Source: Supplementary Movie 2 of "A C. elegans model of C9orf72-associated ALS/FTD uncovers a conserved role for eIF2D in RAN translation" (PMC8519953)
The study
The authors make transgenic worms carrying 75 copies of the human C9orf72 GGGGCC repeat with flanking intronic sequence, and examine repeat-derived dipeptide proteins, neurons, movement and lifespan.

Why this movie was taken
It is part of the behavioural description of the worms. It is listed as a freely moving adult (day 6) C9ubi animal, in which the repeat construct, with a nanoluciferase reporter, is driven by the broadly active snb-1 promoter. Companion movies are for comparison with controls: ΔC9ubi (no repeats or intronic sequence) and UAGubi (an upstream CUG codon changed to UAG). The supplement gives Movies 1 and 2 the same C9ubi description, so one label may be an error; the genotype here is probably, not certainly, C9ubi. Single panel: a round, grey field of view without fluorescence. Smaller worms also in view are not described. No clock or scale bar is visible in the frames supplied; frame interval and scale are not stated. About half the frames are repeats.

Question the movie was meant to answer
How does a day-6 adult of this genotype move when left free on the surface?

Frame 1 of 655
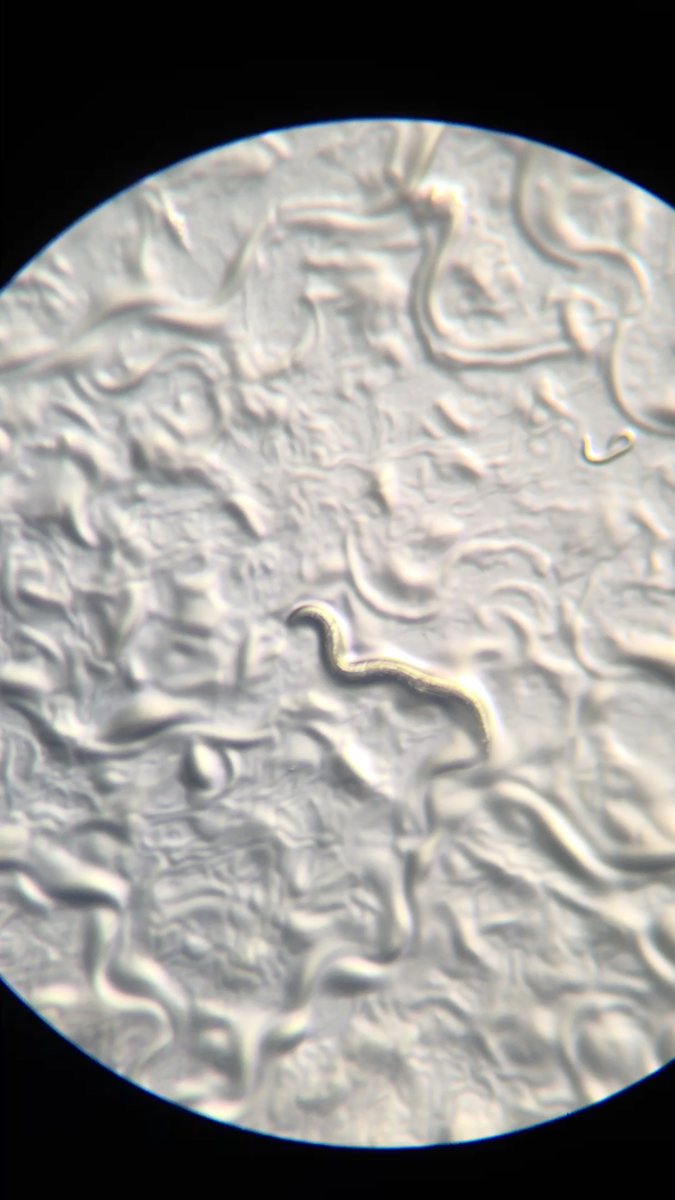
An adult C. elegans lies on its side on a surface, where crawling depends on alternating dorsal and ventral bends. In wild-type worms, cholinergic motor neurons contract body-wall muscle on one side while GABAergic neurons relax the opposite side. Proprioceptive coupling passes each bend along the body, and the pressurised, cuticle-bound body pushes against the groove it presses into the surface, turning waves into thrust. The experiment asks whether this circuit and its muscles still work at day 6 in an animal that probably carries the C9orf72 repeat construct. The snb-1 promoter drives it broadly, including in neurons, where repeat-derived dipeptides could impair transmission; ageing alone also slows worms, so the controls matter.

At this moment the adult holds a wave of opposing bends, tightest near one end and shallower through the mid-body, so its muscles can still set up, or at least hold, an alternating posture rather than lying limp or straight. The sinuous furrows around it record earlier crawling, though not necessarily its own. One furrow meets its far end, so that end may be the tail, but I can't yet tell head from tail. A much smaller worm, probably a larva, is curled nearby. Whether the adult's bends travel, and in which direction, needs later frames.

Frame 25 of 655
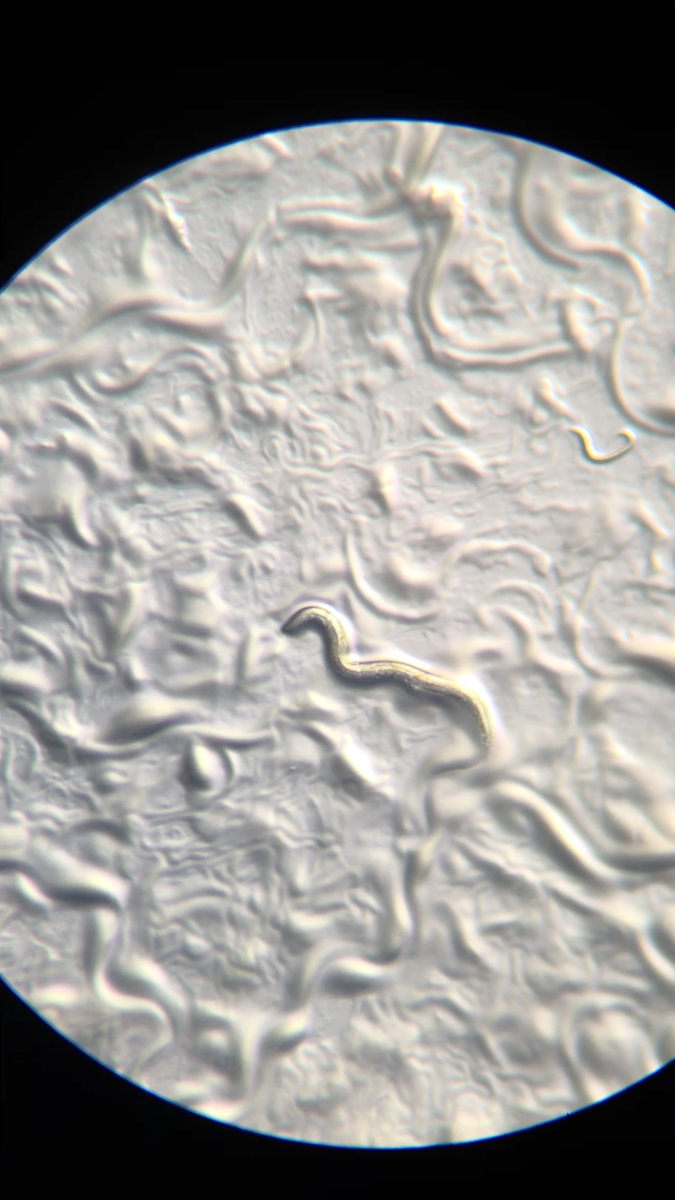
The adult is probably starting slow forward movement led by the tightly bent end. That tip pushes out a little and swings toward the inside of its bend, while the curve behind it opens and shifts slightly toward the mid-body. The posterior half stays almost in its original posture, so the change is mostly confined to the leading end. This supports the earlier guess that the far end is the tail, though a foraging head swing, or brief tail movement before a reversal, could look similar.

Motor neurons and muscle at this end can therefore still change the bend rather than only hold it. In wild-type forward crawling, proprioceptive coupling carries head bends backward; here I cannot yet see a full wave reach the tail. With the frame interval unknown, the small displacement is not evidence of a motor defect.

The small worm also uncurls and extends one end, so the surface permits movement, but its genotype and stage are undescribed and it is no control.

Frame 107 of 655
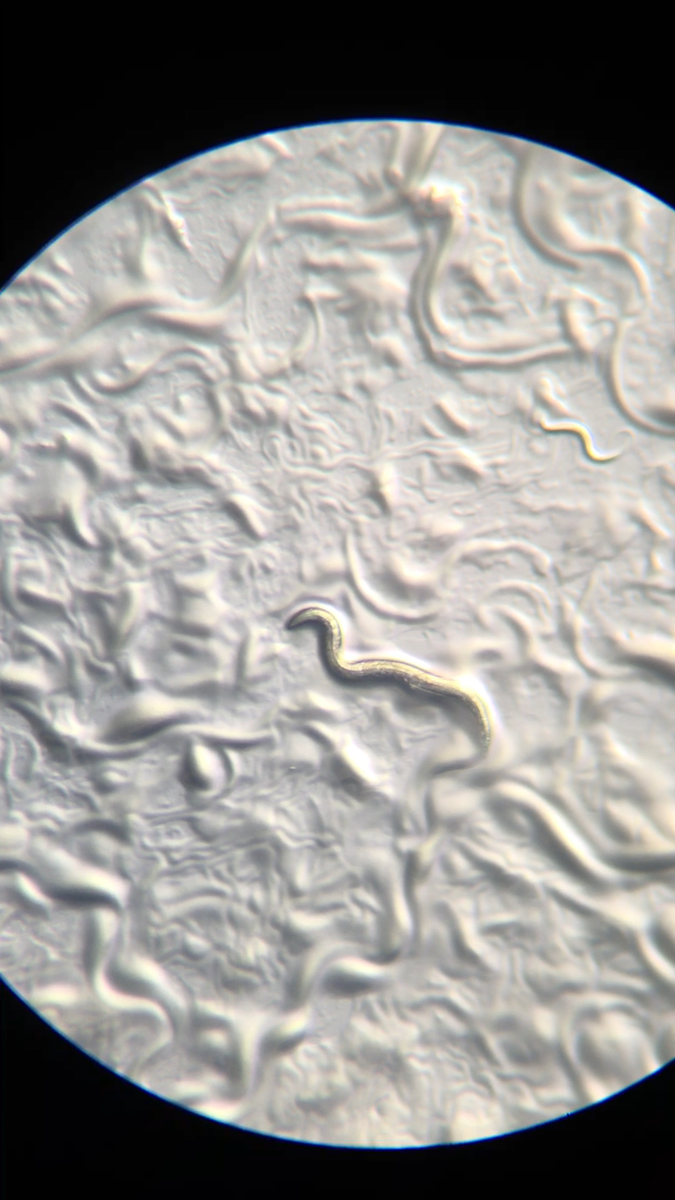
The adult completes a small forward push, then pauses and begins to draw its leading end back. The end first straightens and reaches outward, with a brief flick of its tip, while mid-body granules creep headward and the far end draws slightly out of its furrow. The mid-body then stops, and late in the interval the end retracts into its hook. The slow forward start was therefore real, but since frame 1 it has carried the trunk only about 3% of a body length. The mobile, bluntly tapered tip makes this end more likely the head.

In wild-type worms, motor neurons of the nerve ring control head and neck muscles partly independently of the ventral-cord neurons that bend the trunk. Here some forward drive probably reached the trunk before the head went on probing alone. Stopping after so short a run could be normal pausing or foraging, age-related decline, or weak drive or muscle output linked to the repeats; this interval cannot separate them.

The small worm uncurls and advances a short way, so the surface does not prevent crawling by an animal that size.

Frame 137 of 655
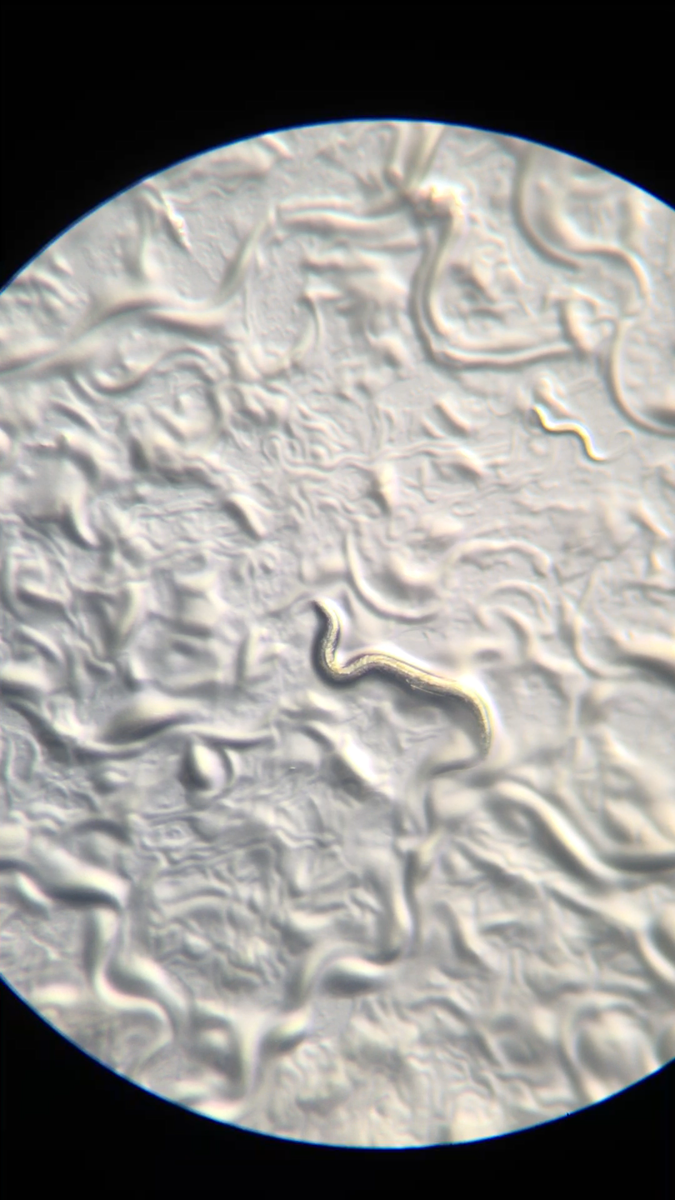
The adult's front half draws back, probably the start of a reversal that does not yet reach the rear. The probable head retreats steadily along the path it had occupied, and the terminal hook nearly disappears. The two bends behind it deepen to take up the length, while the rear half barely moves and granular landmarks in the mid-body stay in place. This is therefore more than another head swing: trunk muscle ahead of the mid-body is now taking part, which weakens the earlier impression that activity was confined to the head.

In wild-type worms, command interneurons such as AVA recruit A-type motor neurons for reversal, and bends travel from tail to head. Here the bends of the front half do shift toward the head relative to the mid-body granules, and the terminal one is leaving at the tip, as a reversal wave would. The rear bend does not yet take part, so the wave is visible only in front. Whether that rear is simply paused, held by its groove, or weakly driven because of age or the repeats remains open.

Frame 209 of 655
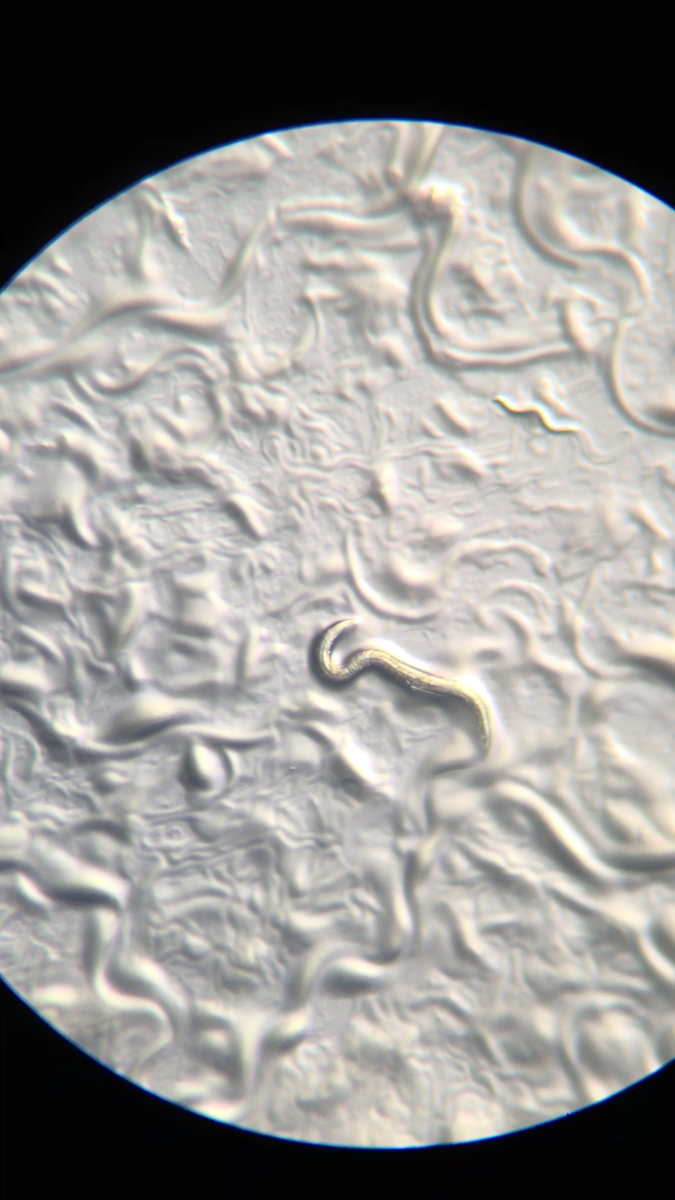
The adult is probably continuing the early phase of its reversal, with an older body bend reaching the head and becoming a hook. The slight opposite bend at the tip is lost, and the tip swings across until head and neck follow the curve that previously lay in the neck. Most of the swing comes early, then it slows and the hook is nearly held. This bend now sits nearer the head than before, and the one behind it deepens, so the bends are still moving headward although granules in the mid-body stay in place. The rear keeps nearly the same posture, so there is still no backward travel.

Muscle on the inner side of the hook is probably shortening while the opposite side lengthens, as the reversal wave arrives from behind. In wild-type worms, SMD and RIV neurons help drive steep head bends and turns, so a deep exploratory swing or the start of a turn could add to the hook. Why so much bending yields so little movement remains unresolved.

The small worm meanwhile crawls forward, leaving a fresh sinuous track.

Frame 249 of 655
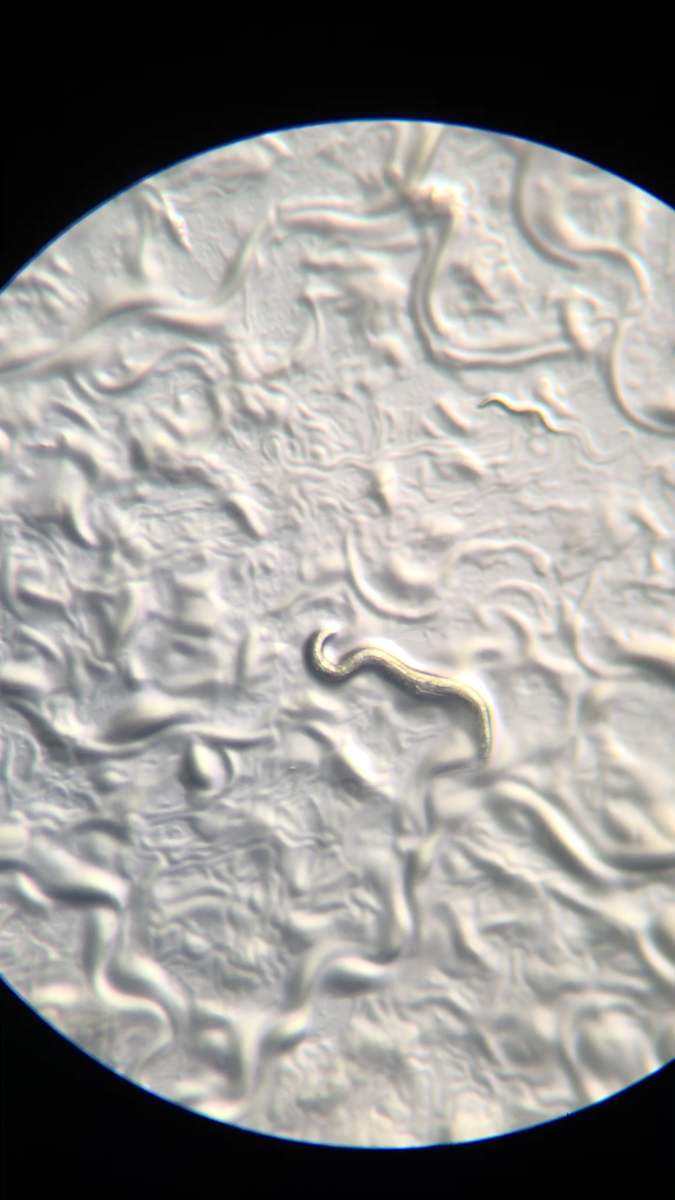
The adult is now probably sliding slowly backward, with its trunk and rear carried along. The head end shortens steadily beyond the hook, granules in the mid-body shift slightly tailward, by about 2% of a body length, and the rear pushes a little farther along its furrow.

The main bends stay almost fixed on the surface while tissue moves through them, so relative to the body they shift toward the head, as expected in a reversal. This suggests that contraction is being coordinated along the trunk, probably through A-type motor neurons, which in wild-type worms can generate the backward rhythm themselves (PMC5780044), and that muscle behind the head can produce some thrust. The hook also bulges slightly outward, so part of the head's retreat is local reshaping rather than travel.

The displacement is small, and whether this slowness reflects age, the repeats or ordinary hesitation remains unresolved. The small worm keeps creeping forward.

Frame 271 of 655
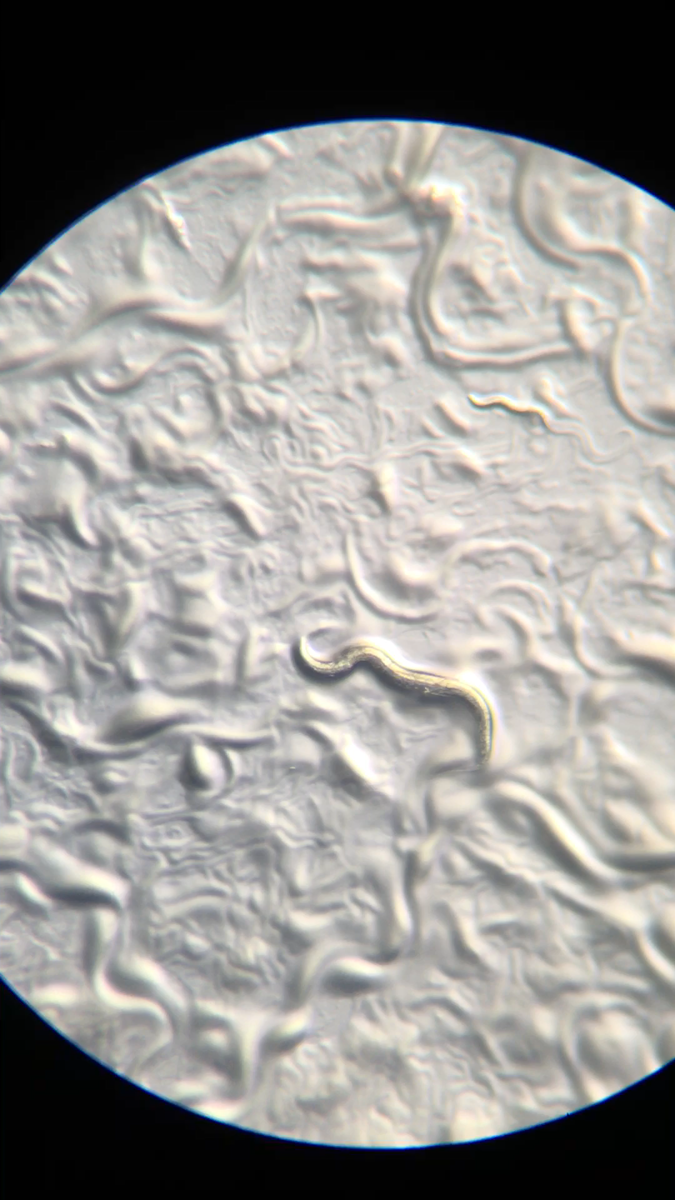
The adult is now backing up more clearly, if the hooked end is the head, with its bends passing toward that end. Mid-body granules shift tailward while the two nearest bends move the opposite way across the surface, and the hook steadily opens and its tip withdraws, apparently leaving an empty curved groove. The far end advances slightly along its furrow.

This strengthens the case for coordinated trunk contraction: muscle on opposite sides is probably shortening in sequence, with proprioceptive coupling helping to pass the bends along. Because the bends slide over the surface instead of staying fixed as before, some of the wave is probably lost as slip, so thrust is modest.

The withdrawing tip now looks narrow, which weakens my head assignment. If it is the tail, this is forward crawling driven by B-type motor neurons, not an A-type-driven reversal. The small worm still creeps forward.

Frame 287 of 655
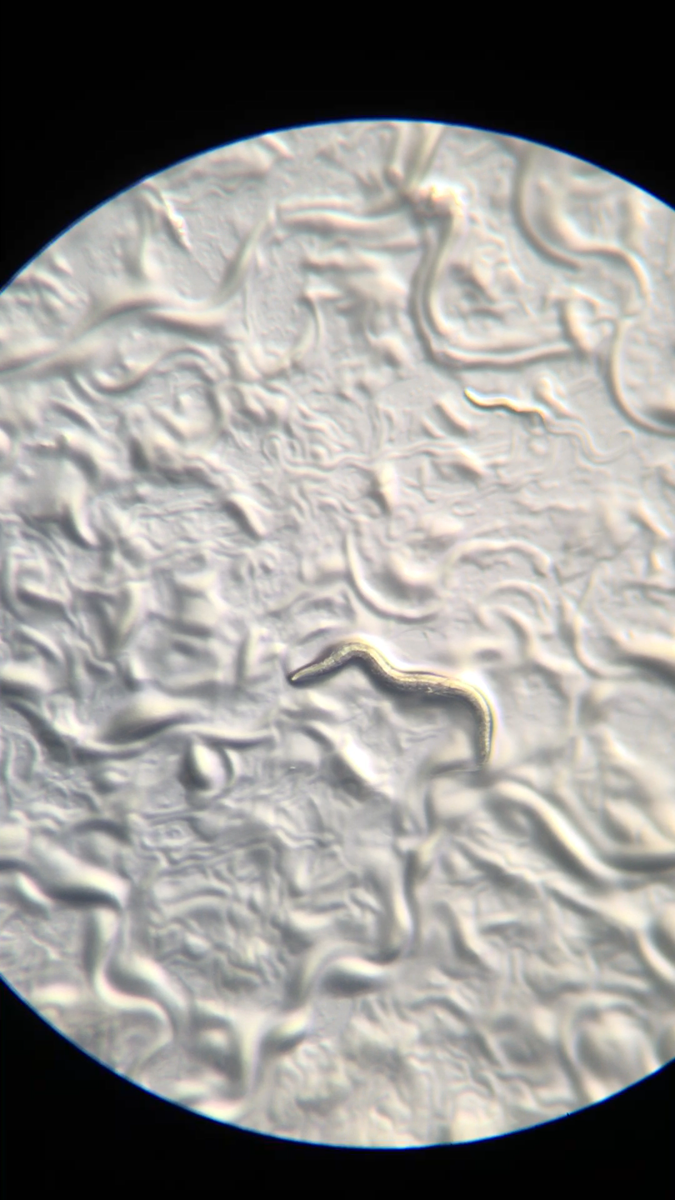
The adult loses its old hook off the head end as the next, opposite bend moves forward to replace it, while the trunk barely travels. The hook opens gradually from its tip at first, then the whole end sweeps across to the other side and straightens. The next two bends shift a little farther toward this end, but the mid-body granules and rear stay almost in place, so backward travel has nearly stalled.

Muscle on the hook's former inner side is probably relaxing while the opposite side shortens. In wild-type worms, GABAergic inhibition helps such a switch; this one shows that the circuit here can still release a long-held bend. Because the bends behind advance together with the release, a reversal wave leaving at the head fits better than an independent head swing, although a swing could add to the sweep.

The extended tip tapers bluntly, with no fine tail spike visible, so I lean back toward calling it the head. The wave now moves with little thrust, which cannot be assigned to repeats, age or hesitation.

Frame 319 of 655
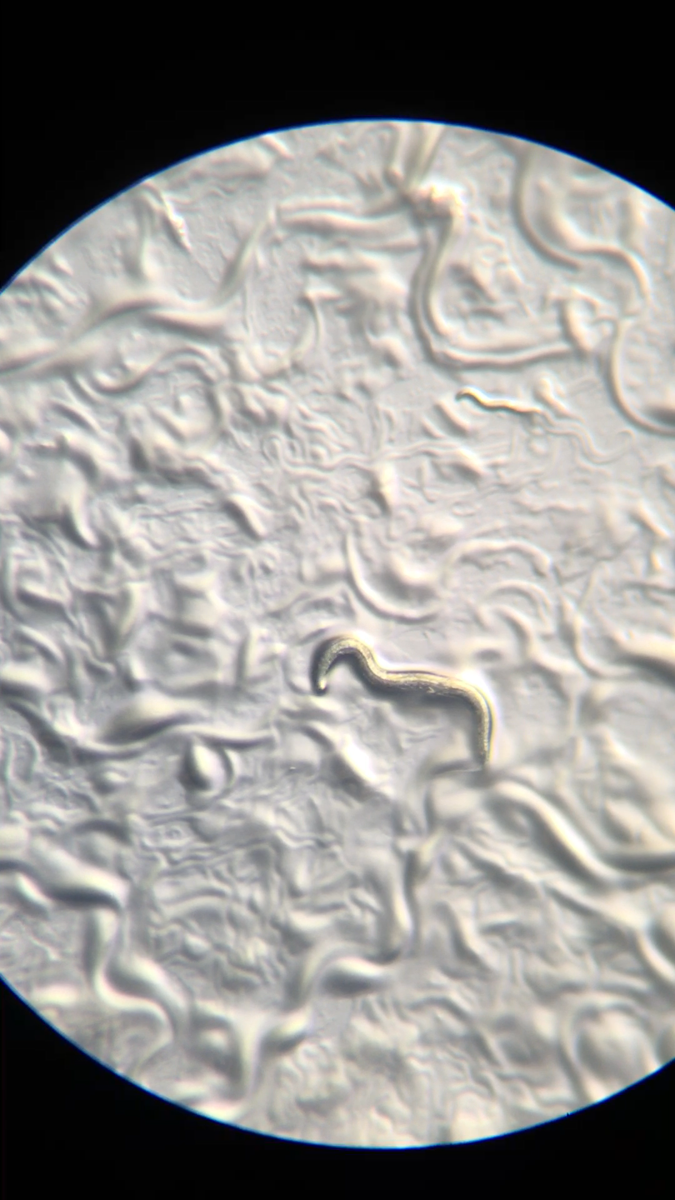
The adult bends its probable head into a new hook on the side opposite to the last one, continuing the alternation while its trunk stays in place. The tip first flicks briefly back toward the old side, then the whole end swings inward, faster toward the close. The new hook grows out of the bend that had followed the old hook along the neck. That bend and the one behind it tighten and edge toward the head, but the mid-body granules and rear barely move.

Muscle on the newly inner side is probably driven while the opposite side relaxes. As one bend leaves at the head and the opposite bend takes its place, the order is that of a reversal wave passing from trunk to head, and it speaks against a head swinging on its own. In wild-type worms, A-type motor neurons supply such a wave.

The end now lies inside an empty groove left by its last sweep, so it has drawn back somewhat. Coupling along the front half is therefore present, but little of the wave becomes travel, for reasons this movie cannot assign to the repeats.

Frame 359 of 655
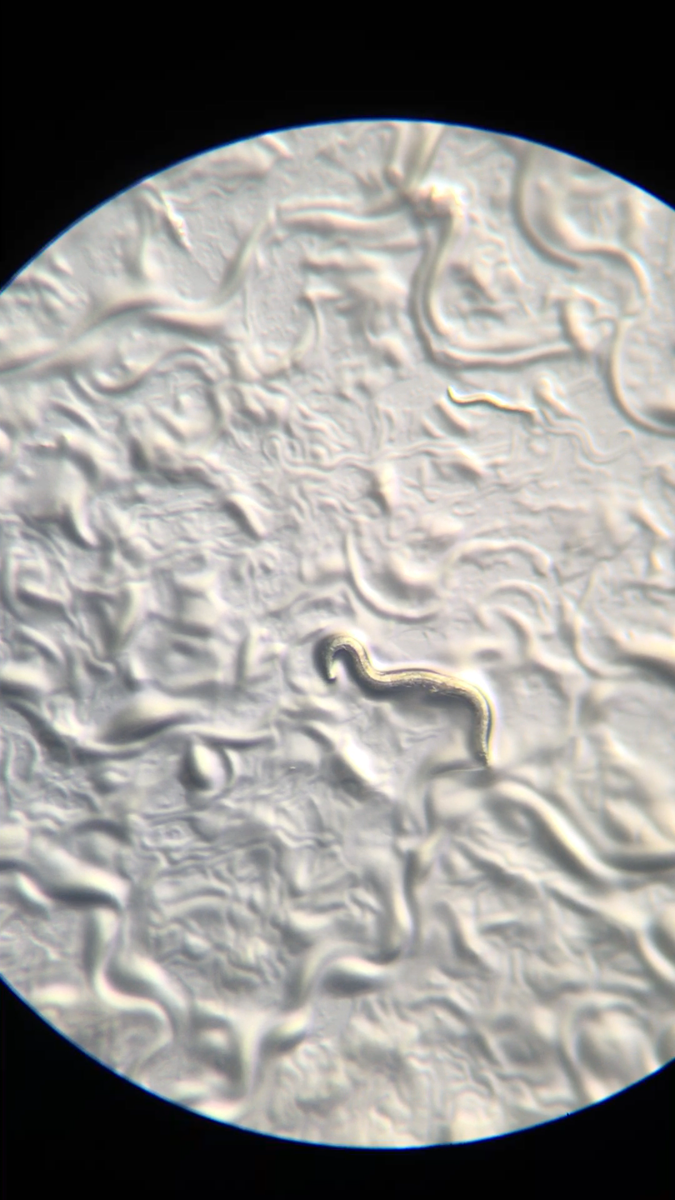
The adult is still slowly backing up, if the hooked end is the head. This end withdraws steadily rather than swinging: the hook's free arm shortens and its tip draws inward and back, leaving a widening empty groove outside the curve. The hook's crest and the opposite bend behind it shift slightly toward this end and tighten. Mid-body granules move only slightly tailward, while the far end edges along its furrow.

Muscle behind the hook is therefore probably contracting on alternating sides in a slow tail-to-head sequence, coordinated by A-type motor neurons if this is a reversal. The rear bend also sits a little farther toward the mid-body, so coupling seems to extend beyond the front half, but the thrust is weak. Much of the shortening is taken up by tighter bends instead of travel.

The withdrawing tip again looks narrow, so a tail, and hence slow forward crawling, remains possible. The small worm creeps forward, raising its front bend. The cause of the adult's slowness is still unresolved.

